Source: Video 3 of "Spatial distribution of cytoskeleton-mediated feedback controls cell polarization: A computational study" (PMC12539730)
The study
The authors combine computer models with live imaging of the social amoeba Dictyostelium discoideum and of neutrophil-like cells to study how feedback between the cytoskeleton and signalling molecules such as Ras relates to cell polarity.

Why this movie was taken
It is one of three example movies from a set in which unstimulated Dictyostelium cells (AX3 strain) were imaged, their circularity and displacement measured, and the cells sorted into shape classes by mean circularity. One living cell is filmed by confocal microscopy in a single greyscale panel. It expresses GFP-RBD, the Ras-binding domain of Raf fused to GFP; bright signal at the membrane is used to report active Ras. The magenta outline and line in the first frame are most likely the cell outline and centroid track from TrackMate (ImageJ); the overlay is absent from the last frame. No drug is mentioned for this cell. Frame interval and scale are not stated and no clock or scale bar is visible; 213 frames.

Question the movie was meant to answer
What shape does the cell take over time, how does it move, and where does the GFP-RBD signal appear?

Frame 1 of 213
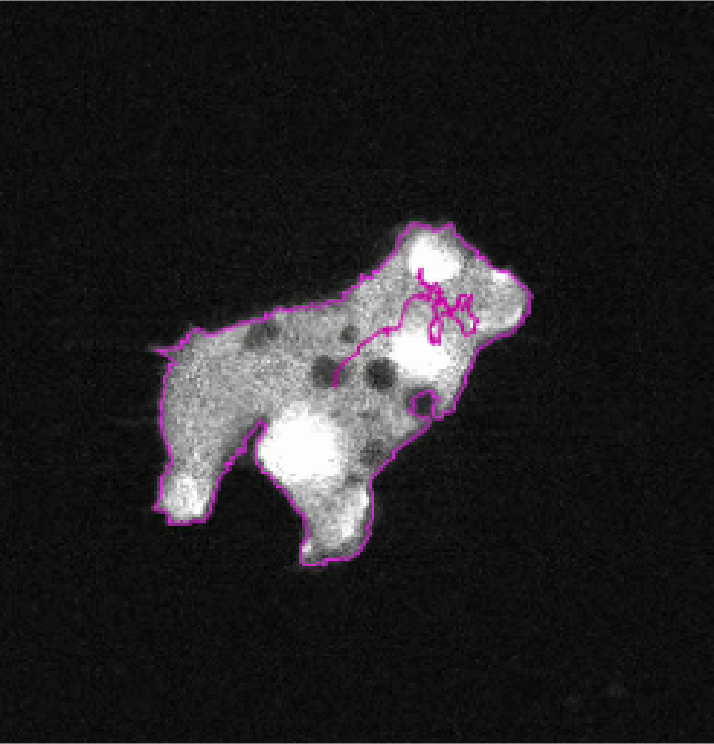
A Dictyostelium amoeba crawls by extending actin-driven pseudopods from some parts of its cortex while myosin II contracts others. In other work on this organism, Ras switches on in self-organising membrane patches even without a chemoattractant (PMC6432713). Ras signals through PI3K and TORC2 to promote actin assembly, and actin feeds back on Ras. GFP-RBD binds active Ras, so it moves from the cytosol to the membrane wherever a patch fires. The movie asks how those patches relate to this unstimulated cell's shape and movement.

The cell is now spread and multipolar, with no single front. Two lobes extend on one side and a broad, blunt region on the other. GFP-RBD lines the edge of the blunt lobe and brightens one flank of a lobe opposite, suggesting that separate Ras-active sites compete; the signal in the third lobe is more diffuse. The three saturated bodies inside differ in size and have soft borders. They could be Ras-active patches on the substrate-facing membrane seen face-on, or nuclei holding the reporter; one image cannot decide. The dark round spaces exclude GFP and are probably vacuoles or macropinosomes; one at the edge may be open to the medium. The track is drawn in full and starts at the cell's present centre, so its smooth stretch is an early run and its convoluted part later local wandering.

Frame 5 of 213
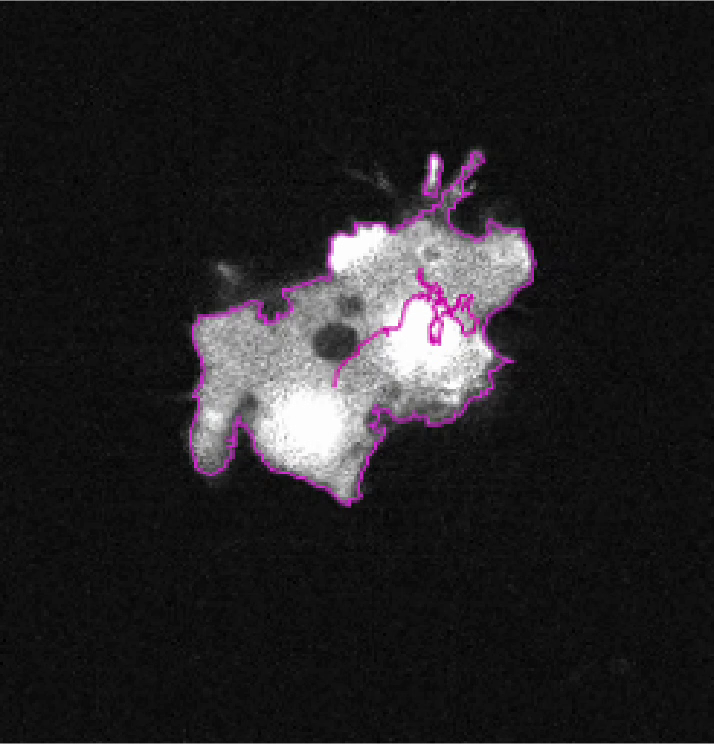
The amoeba is shifting its Ras activity away from the two lobes on one side and toward the opposite flank. A weak GFP-RBD spot on that quiet edge grows steadily into an intense patch, and the membrane bulges there. This fits positive feedback between Ras and actin, though actin is unlabelled. The two lobes shorten as their signal fades, after a brief brightening in one of them, and myosin II contraction probably helps pull them in. The blunt lobe holds its place, so the cell remains multipolar.

Of the three bright interior bodies, one shrinks to nothing and another spreads irregularly to the margin, which nuclei would not do; the third persists. They are more likely Ras-active patches on the substrate-facing membrane, seen face-on, although focus drift could contribute. In other work, axenic strains, which lack the RasGAP NF1, form such basal patches as well as enlarged macropinocytic cups (PMC5154761, PMC4374526).

Thin projections now visible beyond the active flank are probably filopodia. Two central vacuoles become one larger one, by fusion or by one leaving focus.

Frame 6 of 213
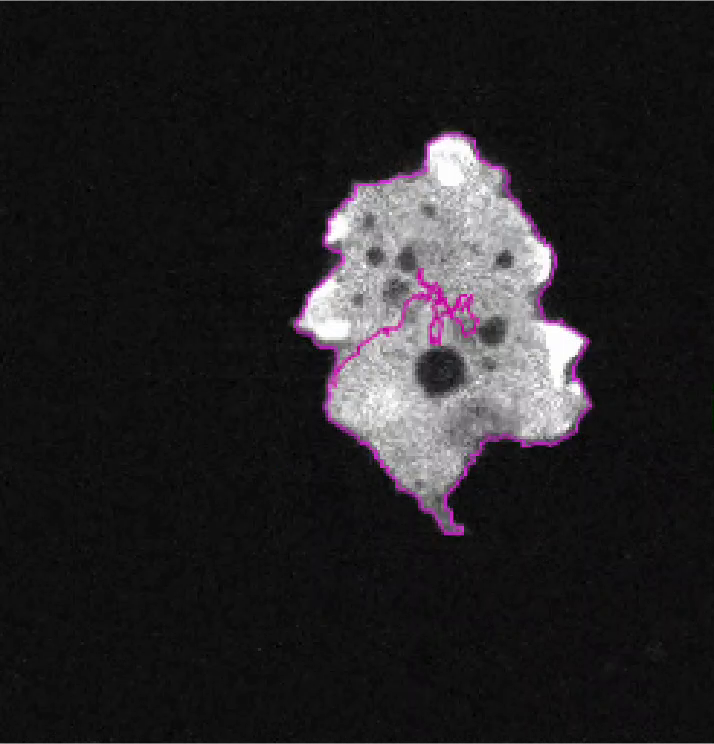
This frame does not show what the amoeba does next. It is a nearly exact duplicate of an image from late in the same recording, so the apparent jump to a rounder cell with a thin tail is an ordering error in the film and not a reorganisation of the cortex. The abrupt loss of the old lobes, the interior bright bodies and the vacuole pattern therefore says nothing about their fate, and no skipped time needs to be invoked.

Taken alone, the image does show the same cell in another state. GFP-RBD marks several separate protrusions, strongly at one blunt tip and at short lobes along both flanks, while the narrowing opposite end with its thin tail has no enrichment. Active Ras is therefore confined to local cortical patches in that state too, and an unlabelled, tapering end is probably cortex that contracts or is held by adhesion. Whether it is a true rear cannot be judged from one displaced image. One labelled flank encloses a small notch, which could be a macropinocytic cup or simply a gap between lobes.

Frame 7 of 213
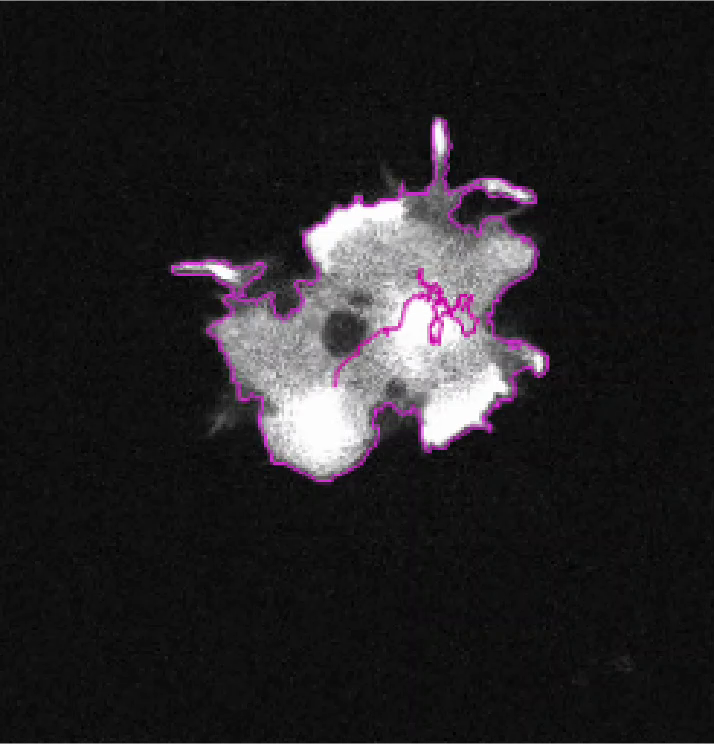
The amoeba, seen again in its true order, has strengthened the flank that was already firing and opened a second Ras site against it. The upper GFP-RBD patch of two frames ago is now a broad band along the margin, and a new band fills the opposite lower margin, where the edge was only faintly ruffled. These opposed fronts probably pull against one another. Of the two old lobes, one has been pulled in and the other now lies within a rounded lobe.

The bright area in the rounded lobe and the one at mid-cell are the two interior bodies already present earlier, not new patches. They have lasted since the start, so they are more persistent than the rims at the edge; a basal Ras patch still fits, and a nucleus is not excluded for these two.

Slender extensions with bright distal parts and dim bases reach out from several sites. They may be new Ras-active projections or remnants of withdrawn lobes; one curves around medium like the lip of an open cup, though uptake is not shown.

The large central vacuole also persists. The cell's centre has moved on along the smooth stretch of the track, which supports an early run.

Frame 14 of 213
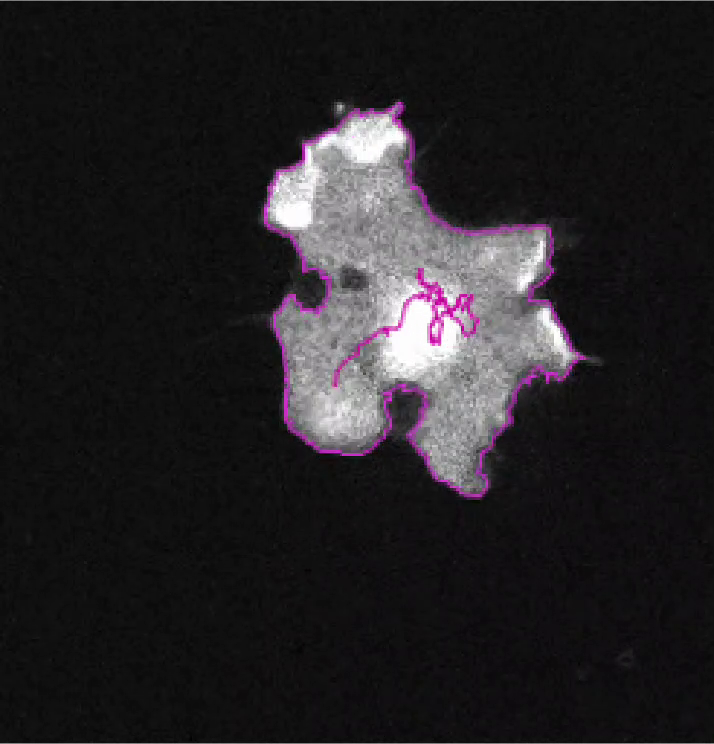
The amoeba is reallocating Ras activity among its competing fronts, with one lobe now winning. The GFP-RBD band on the advancing margin splits into two patches as that lobe pushes well outward, resembling the pseudopod splitting described in other Dictyostelium work. On the opposite side, the Ras band narrows to the tip of a still-lengthening lobe and then disappears, while the rounded lobe beside it dims later and pulls back slightly. Local inhibition or competition for signalling components could cause this. Two small patches strengthen on another flank, so the cell remains multipolar.

The slender extensions lose their bright distal signal and thin to faint threads, so they were more likely remnants or retraction fibres than new fronts.

Of the two long-lived interior bodies, the one in the rounded lobe fades in place, as a basal Ras patch should and a nucleus should not. The mid-cell one persists, so a thicker cell body or a nucleus remains possible there. The large vacuole shrinks gradually and vanishes, consistent with emptying or focal drift. Two rounded notches still look open to the medium, so uptake remains unproven.

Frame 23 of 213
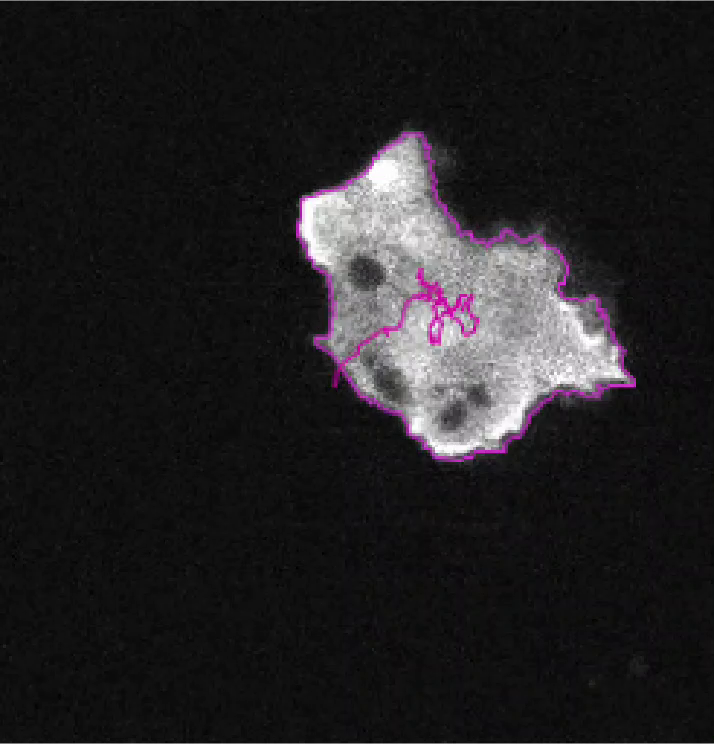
The amoeba goes through a lull in Ras activity at its edges, then fires new patches at several sites. The lead of the "winning" lobe was brief: its two GFP-RBD patches leave the margin and shrink to compact round spots, probably on the substrate-facing membrane, as the lobe narrows and pulls back. The opposite flank's patches also fade and the outline smooths, as expected when actin-driven extension loses to cortical contraction; the cell's visible area falls by about a fifth. One spot then vanishes, and bright rims appear late along that lobe's shoulder, the lower margin and the opposite flank, where a pointed lobe pushes out. Polarity is still unsettled.

The mid-cell bright body, present from the start, fades as these rims arise. A nucleus would stay, so a long-lived basal Ras patch is the better reading; reporter may be redistributing from a limited pool, though focus could contribute.

The deep lower notch closes as several vacuoles appear nearby and enlarge, strengthening the case for macropinocytosis, although sealing was not caught. The other notch simply flattens out.

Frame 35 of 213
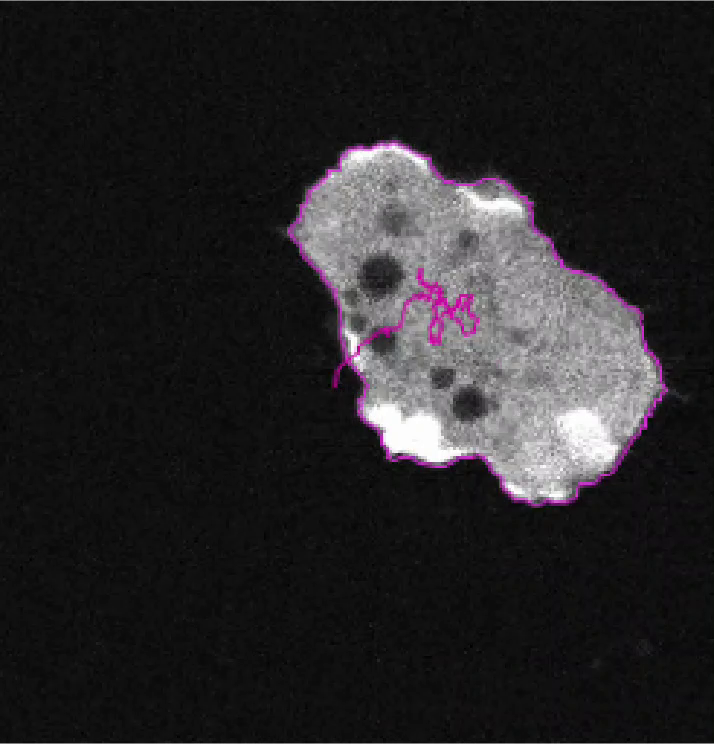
The amoeba turns its scattered Ras sites into a nearly continuous active cortex, spreads, then breaks that activity back into patches. GFP-RBD rims lengthen along both flanks and across the concavity between the lower and pointed lobes; that gap fills and the outline becomes a broad oblong. This fits Ras-driven actin assembly pushing out much of the edge at once, so the cell expands, by about a third in visible area, more than it travels. The cytosol dims by only about a tenth and goes on dimming after the rims have begun to retreat, while the cell is still spreading. Flattening therefore explains it at least as well as reporter recruitment from a limited pool.

The outer flank then goes quiet, and the lower band splits into two large patches beside a newly advancing, thin-rimmed lobe. One patch now lies inside the edge, probably on the substrate-facing membrane or in a cup. On the opposite shoulder, a bright arc curves around a dim pocket, possibly a macropinocytic cup or fold.

Two lower vacuoles merge into one round body, probably by fusion, which later shrinks; several small ones appear late.

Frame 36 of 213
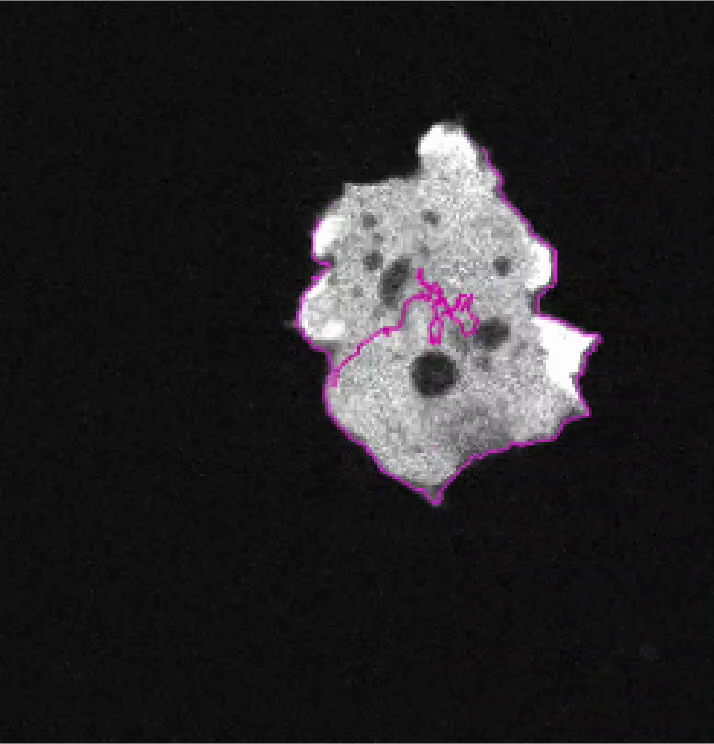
This frame again interrupts the true sequence. It is a nearly exact duplicate of an image from late in this recording, and it closely follows the moment shown in the earlier displaced frame. The cell did not suddenly shrink, brighten or gather its Ras activity at one end between the previous frame and this one, so no polarity change, and no conclusion about the cytosolic reporter pool, can be drawn here.

Taken alone, the image shows the same cell with GFP-RBD filling the upper lobe, two lobes on one flank and two corners on the other, while the lower margin tapers between concave edges to an unlabelled point shorter than the tail in the earlier displaced image. Read as the next moment after that image, the point is a protrusion being drawn in without active Ras at its tip, probably by contraction, while several other sites keep firing. The largest patch borders an indentation between two corners, which could be an open macropinocytic cup or only a gap between projections.

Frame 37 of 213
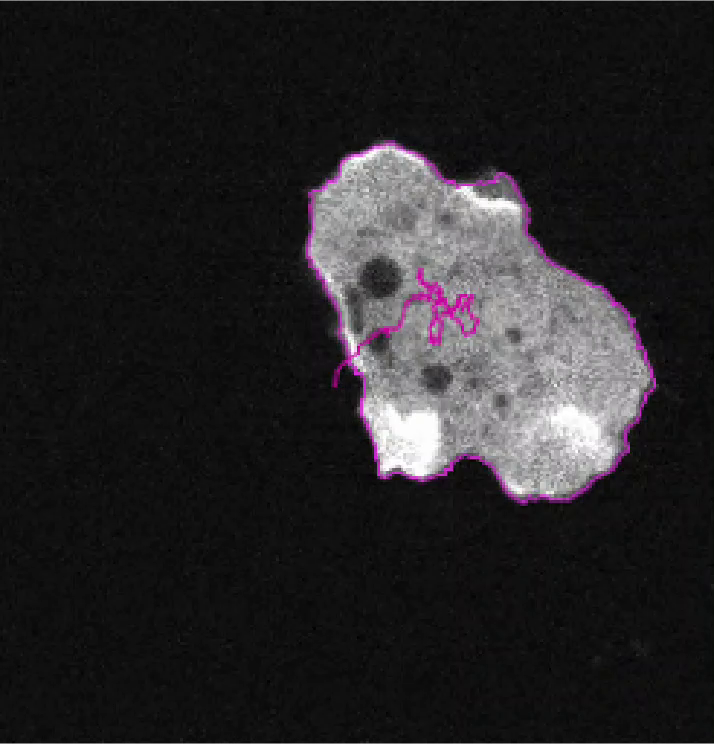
The amoeba continues smoothly from the broad oblong seen before the displaced frame, with its Ras activity still concentrated at the lower end. That end carries two blunt lobes separated by a notch, each with a large GFP-RBD patch. One patch reaches the edge; the other lies mostly inside it and is weakening, probably on the substrate-facing membrane. The upper lobe and part of one flank keep only thin rims, and the broad outer flank remains nearly unlabelled. Spreading has stopped: the cell covers slightly less area than before, as expected now that most of the cortex has lost active Ras. The cytosol has hardly changed.

On the upper shoulder, a bright Ras-active band still borders a dim pocket enclosed by a faint outer lip. This could be a macropinocytic cup or a fold; sealing is not seen. One lower vacuole has shrunk or left focus, while the large upper one remains. The cell's centre has barely moved.

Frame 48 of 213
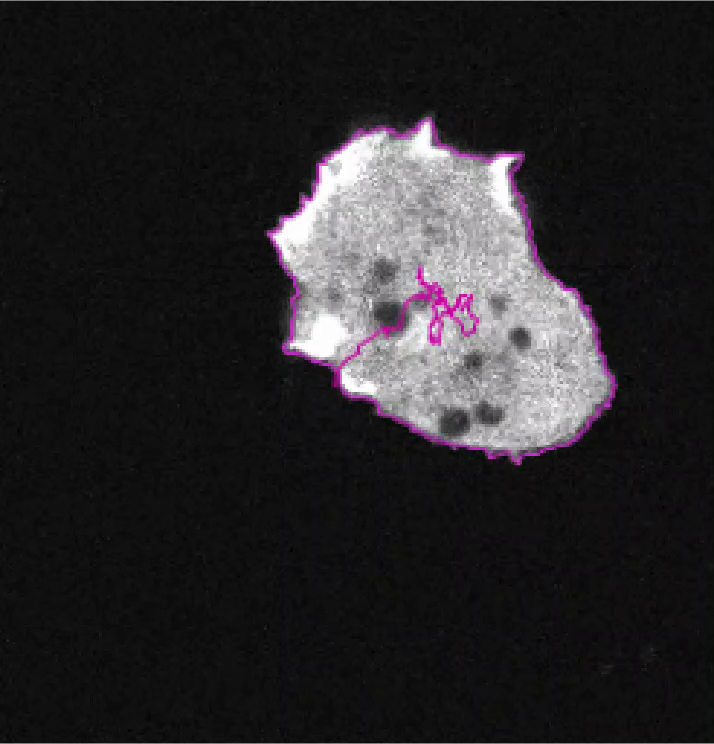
The amoeba is moving its active end: Ras dies away at the lower end and builds around the upper end and the adjoining flank. The two lower GFP-RBD patches draw in from the edge and become compact. The smaller shrinks, briefly shows a dim centre and vanishes. The larger stays saturated, then collapses abruptly to two bright rims around a narrow dark lumen, followed by a small vacuole at the same place. That is what a macropinosome looks like if active Ras lingers on it after cup closure, as reported elsewhere (PMC10806400); closure itself was not seen. The lower notch flattens, and that end becomes a smooth, unlabelled margin that finally rounds, probably through cortical contraction.

Meanwhile, the flank's thin Ras rim thickens, splits and pushes out a lobe before the larger lower patch is gone. A broad band then appears rapidly along the upper margin, with pointed corners. This order suggests overlapping competition. The cytosolic signal rises by about a quarter as the lower patches empty and falls again as the upper band forms, fitting reporter exchange with a limited pool.

The shoulder pocket fills with cytosol instead of sealing, so it was more likely a thin protrusion or fold. Two vacuoles merge, round up and disappear, perhaps by contractile-vacuole discharge, though focal drift is possible.

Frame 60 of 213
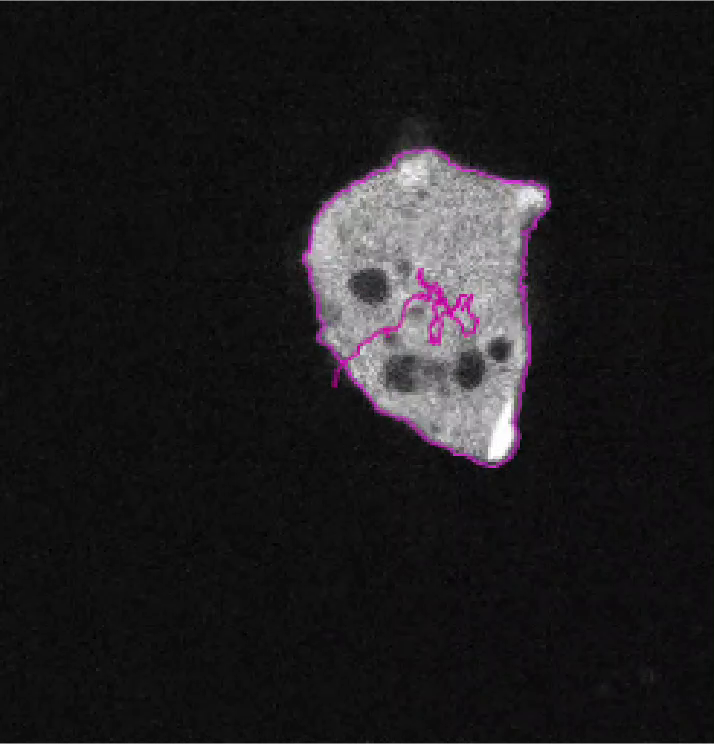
The amoeba abandons its broad upper front, contracts, and re-fires Ras at the lower end that had gone quiet. The side lobe loses its GFP-RBD patch first, narrows to a point and is withdrawn, leaving a straight flank; its notch opens out rather than sealing, which argues against a macropinocytic cup there. As this lobe retracts, a thin Ras-active rim appears on the lower margin and gradually intensifies into one saturated patch at the tapering tip. The upper band meanwhile shrinks to weak corner patches, and one corner rounds off.

The old and new sites overlap in time, again suggesting competition. The smaller, triangular outline fits contraction outpacing extension. A lower tip that is now strongly Ras-active is not a simple rear, but it has barely advanced, and the cell still makes little net headway.

Two lower vacuoles become one, which then vanishes; new ones later appear and enlarge nearby. This repeated cycle favours contractile-vacuole filling and discharge, though focal drift remains possible.

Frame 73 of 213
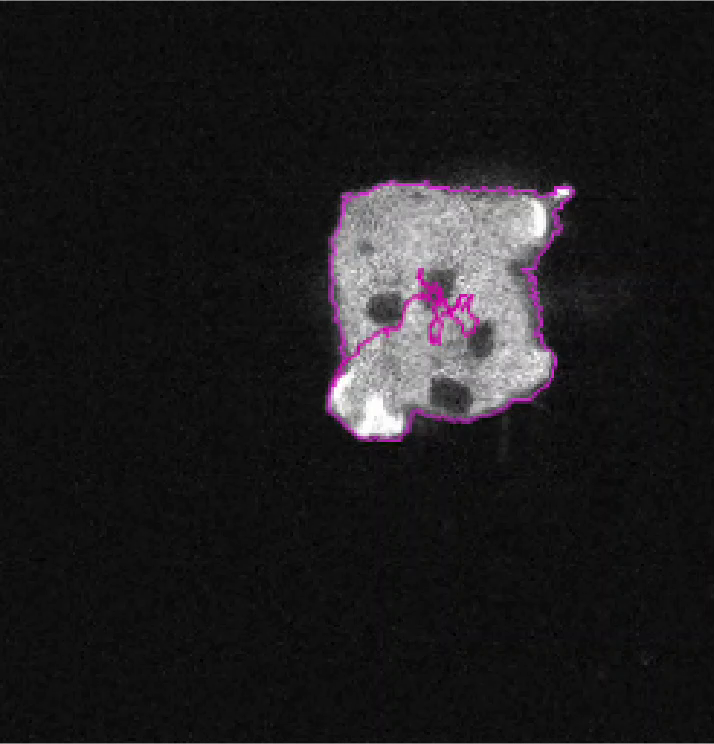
The amoeba is moving its dominant Ras site from the lower tip to the opposite lower corner. The tip pulls in while its GFP-RBD patch is still saturated, so active Ras alone does not guarantee extension here; contraction or weak adhesion probably outweighs local actin assembly. A faint rim then arises separately on the far flank, thickens steadily and drives out a blunt lobe, where it finally splits in two. Meanwhile the old patch breaks up, narrows to a flank band and fades, an overlap that again suggests competition.

The upper corner, after losing its signal, re-fires and pushes out a thin, bright-tipped point while its main patch settles inside the edge. With opposed corners active, the cell becomes compact and squarish and makes little net progress.

A small Ras-rimmed loop briefly encloses a dim pocket on the flank, then disappears without a clearly traceable vacuole, so it was probably an abortive cup or a fold. The upper vacuole vanishes quickly and others swell elsewhere, consistent with continued contractile-vacuole cycling, unless focus shifted.

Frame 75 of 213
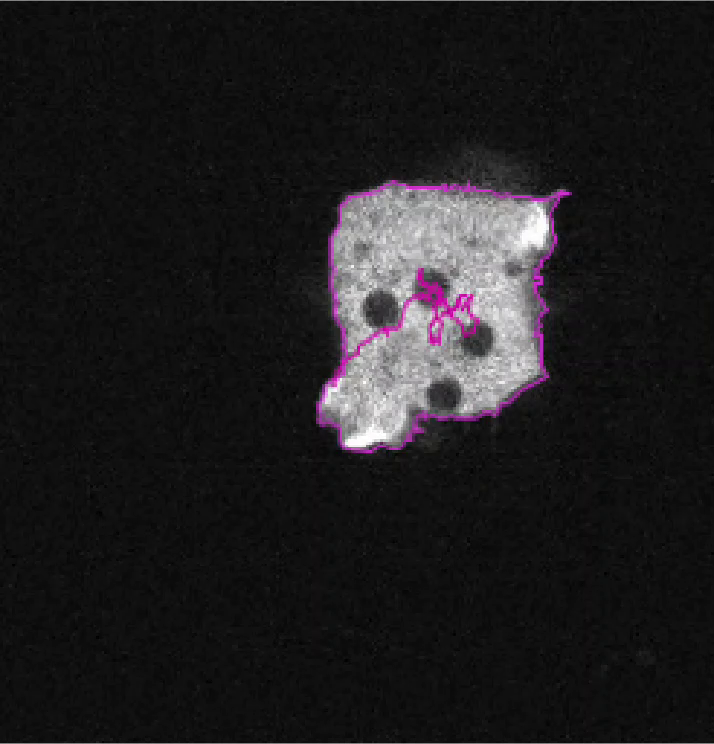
The amoeba is extending its new lower front while its older flank lobe contracts, continuing the handover described before. On the advancing lobe, the two GFP-RBD patches move outward and thin into separate bands at its leading corners, as if Ras activity is being carried with the extending membrane. The lower corner opposite loses its weak signal and shrinks from a rounded lobe to a point, probably by contraction. The upper corner keeps a compact Ras patch, but its thin projection loses its bright tip, and the indentation below it fills in. The two opposed Ras sites remain, so polarity stays unsettled.

Several angular vacuoles become round, consistent with fluid filling, although focus could contribute.

The one intervening frame, with its many-lobed outline, is a third displaced duplicate from late in the recording. Leaving it out, the cell passes smoothly from the frame before to the frame after, so no sudden change of shape or of Ras pattern took place.

